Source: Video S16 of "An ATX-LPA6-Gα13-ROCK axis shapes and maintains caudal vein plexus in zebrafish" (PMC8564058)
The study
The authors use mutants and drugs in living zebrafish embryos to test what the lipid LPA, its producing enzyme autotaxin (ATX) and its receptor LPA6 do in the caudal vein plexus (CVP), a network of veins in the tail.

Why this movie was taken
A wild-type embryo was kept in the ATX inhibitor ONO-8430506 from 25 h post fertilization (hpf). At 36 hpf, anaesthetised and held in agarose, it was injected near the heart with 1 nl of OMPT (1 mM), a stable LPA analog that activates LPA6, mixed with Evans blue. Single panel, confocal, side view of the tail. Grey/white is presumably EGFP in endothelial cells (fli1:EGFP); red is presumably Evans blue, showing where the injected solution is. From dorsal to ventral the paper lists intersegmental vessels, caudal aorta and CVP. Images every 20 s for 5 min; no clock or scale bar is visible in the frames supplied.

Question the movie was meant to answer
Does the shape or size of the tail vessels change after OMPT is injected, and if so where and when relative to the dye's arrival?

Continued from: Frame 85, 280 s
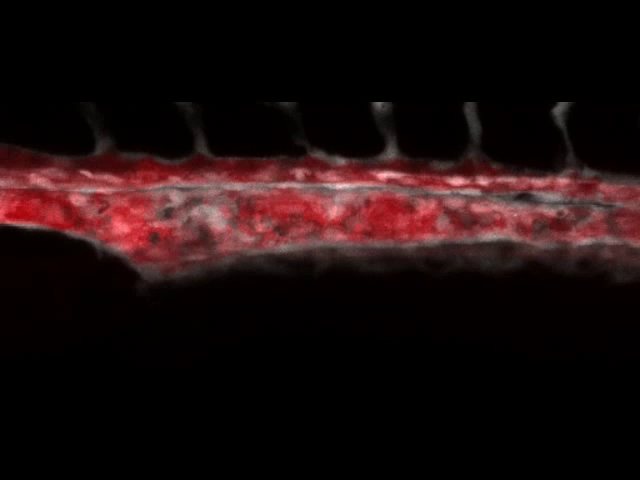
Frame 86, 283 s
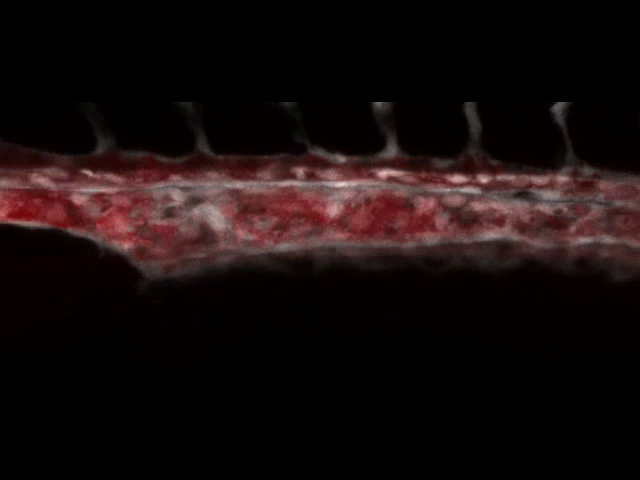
The narrowed veins keep their calibre while the bolus thins out. In this new acquisition, Evans blue drops through the aorta and most of the plexus while EGFP stays about as bright, so dye loss is more likely than general dimming. The headmost vein retains the strongest dye, which fits washout toward the heart, with more dilute blood following through the artery. The rounded dye-free spot inside the pocket has disappeared while its more tailward neighbour persists, supporting a passing blood cell and a fixed pillar. Together these strengthen the case for continuing flow, although neither was tracked directly.

The pocket's tip and the ventral wall rise only slightly, much like the aorta, so the plateau now spans another real step. Veins do not relax as the dye falls. OMPT may be falling too, but it is a stable analog, and LPA6–Rho tension could outlast the peak dose.

The faint tint ventral to the wall does not fall with the lumen: dye inside drops by about two-fifths while the tint holds or edges up. Glare would fade with its source, so some dye probably lies outside the vein, as a slow leak through strained junctions could leave it. There is no plume, and dye held in the wall remains possible.

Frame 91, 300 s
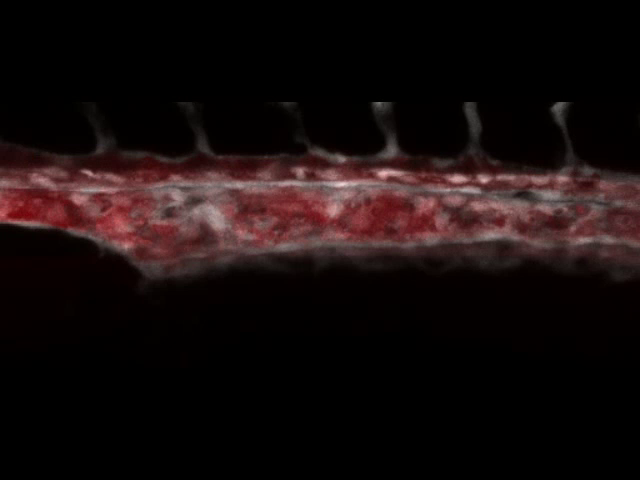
The tail vessels show no new change, because this interval holds the acquisition seen at 283 s. The pocket's tip, the ventral wall, the dye-free spots and the pattern of Evans blue all match within flicker, so neither the plateau nor the washout gains time.

The held view shows a broad EGFP-bright mass spanning much of the pocket's depth, where endothelial cell bodies were spread apart at baseline. Dyed spaces persist around it, so the cells are packed closely without visibly closing the vein.

Across the movie, the CVP first swelled by about an eighth, then narrowed after dye arrived, tailward segment first and headward pocket last, with a lag of roughly one or two acquisitions, and did not re-expand. The aorta, exposed earlier, narrowed too, by about a fifth to a third, mostly just after dye filled it. This order fits an endothelial contraction triggered by OMPT and stronger in veins, probably through LPA6–Rho actomyosin. Recoil from the early swelling may help at first but cannot carry the veins far below their starting depth. The movie shows neither receptor activity nor a dye-only control, so injection or pressure effects aren't fully excluded.

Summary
The CVP is a thin-walled venous network returning blood from the tail. In cultured human endothelium LPA6 acts through Gα13, RhoA and ROCK to build actin stress fibres and raise permeability [PMC4657331]; OMPT activates it without autotaxin. The autotaxin-inhibited plexus started broad, with well-spaced endothelial cells, and swelled by about an eighth up to 103 s, beginning before dye arrived. Evans blue reached the caudal aorta by about 63 s and entered the tailward CVP by 83 s. The venous wall there began moving toward the aorta at 103 s and clearly narrowed at 123 s. Narrowing reached mid-plexus at 143 s and the headward pocket at 163–183 s, following dye by none to two acquisitions. Each region finally lost about two-fifths of its baseline depth, and close to half of its swollen depth in the middle and pocket. Cells crowded together, but dyed spaces remained. Shortening slowed after 203 s, and the veins stayed narrow through 283 s while dye thinned. The 300 s view repeats that acquisition. Probably LPA6–Rho tension drove this, but neither was measured.

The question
Yes: the CVP narrows markedly after dye arrives, first at its tailward end (103–123 s), then in mid-plexus (143 s) and the headward pocket (163–183 s). It stays narrow to the last real acquisition at 283 s. Comparing 0, 103, 200 and 243 s shows this best. The aorta narrows too, by about a sixth along much of its length between 83 and 123 s and by a fifth to a third in the end, less than the veins. The movie clearly answers where and roughly when, within the 20 s sampling. It only partly supports OMPT as the cause, because it lacks a dye-only injection, pressure measurement and receptor-deficient embryo. Companion sequences from the same study help: two other broad plexuses filled with far stronger dye without this rapid narrowing, so dye filling alone need not cause it, while another narrowed from the tailward end as here. I could not confirm which solution or genotype each one shows.

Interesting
1. The plexus widens before contracting. From 0 to 103 s the aortic floor moves dorsally and the ventral wall ventrally, while the spacing of the intersegmental roots barely changes, so neither drift nor magnification explains it. Injected volume could distend compliant veins; tilt may contribute. Confidence is moderate to high for the widening, low for its cause. Test with vehicle injections at several volumes and three-dimensional imaging.

2. The veins narrow more than the aorta, although the aorta meets dye first. Venous endothelium may have more LPA6 signalling or a softer wall. Part of the aortic change could be the swollen vein pushing on its floor. Confidence is high for the difference, low for its cause. Test with vessel-specific receptor loss and Rho or myosin reporters.

3. A weak dye tint just ventral to the contracted vein rises gradually from 163 s and persists when dye inside falls by about two-fifths at 283 s. A slow leak through strained junctions would fit. Confidence is moderate for the tint, low for leakage. Test with fluorescent dextrans of several sizes.

4. The pocket's base moves tailward by about two-fifths of an intersegmental spacing relative to the intersegmental roots. A ventral EGFP-positive tag trails it. The venous wall may slide past its surroundings on stretched tethers. Confidence is high for movement, low for tethering. Test by imaging matrix and junctions, then laser-cutting the tag.

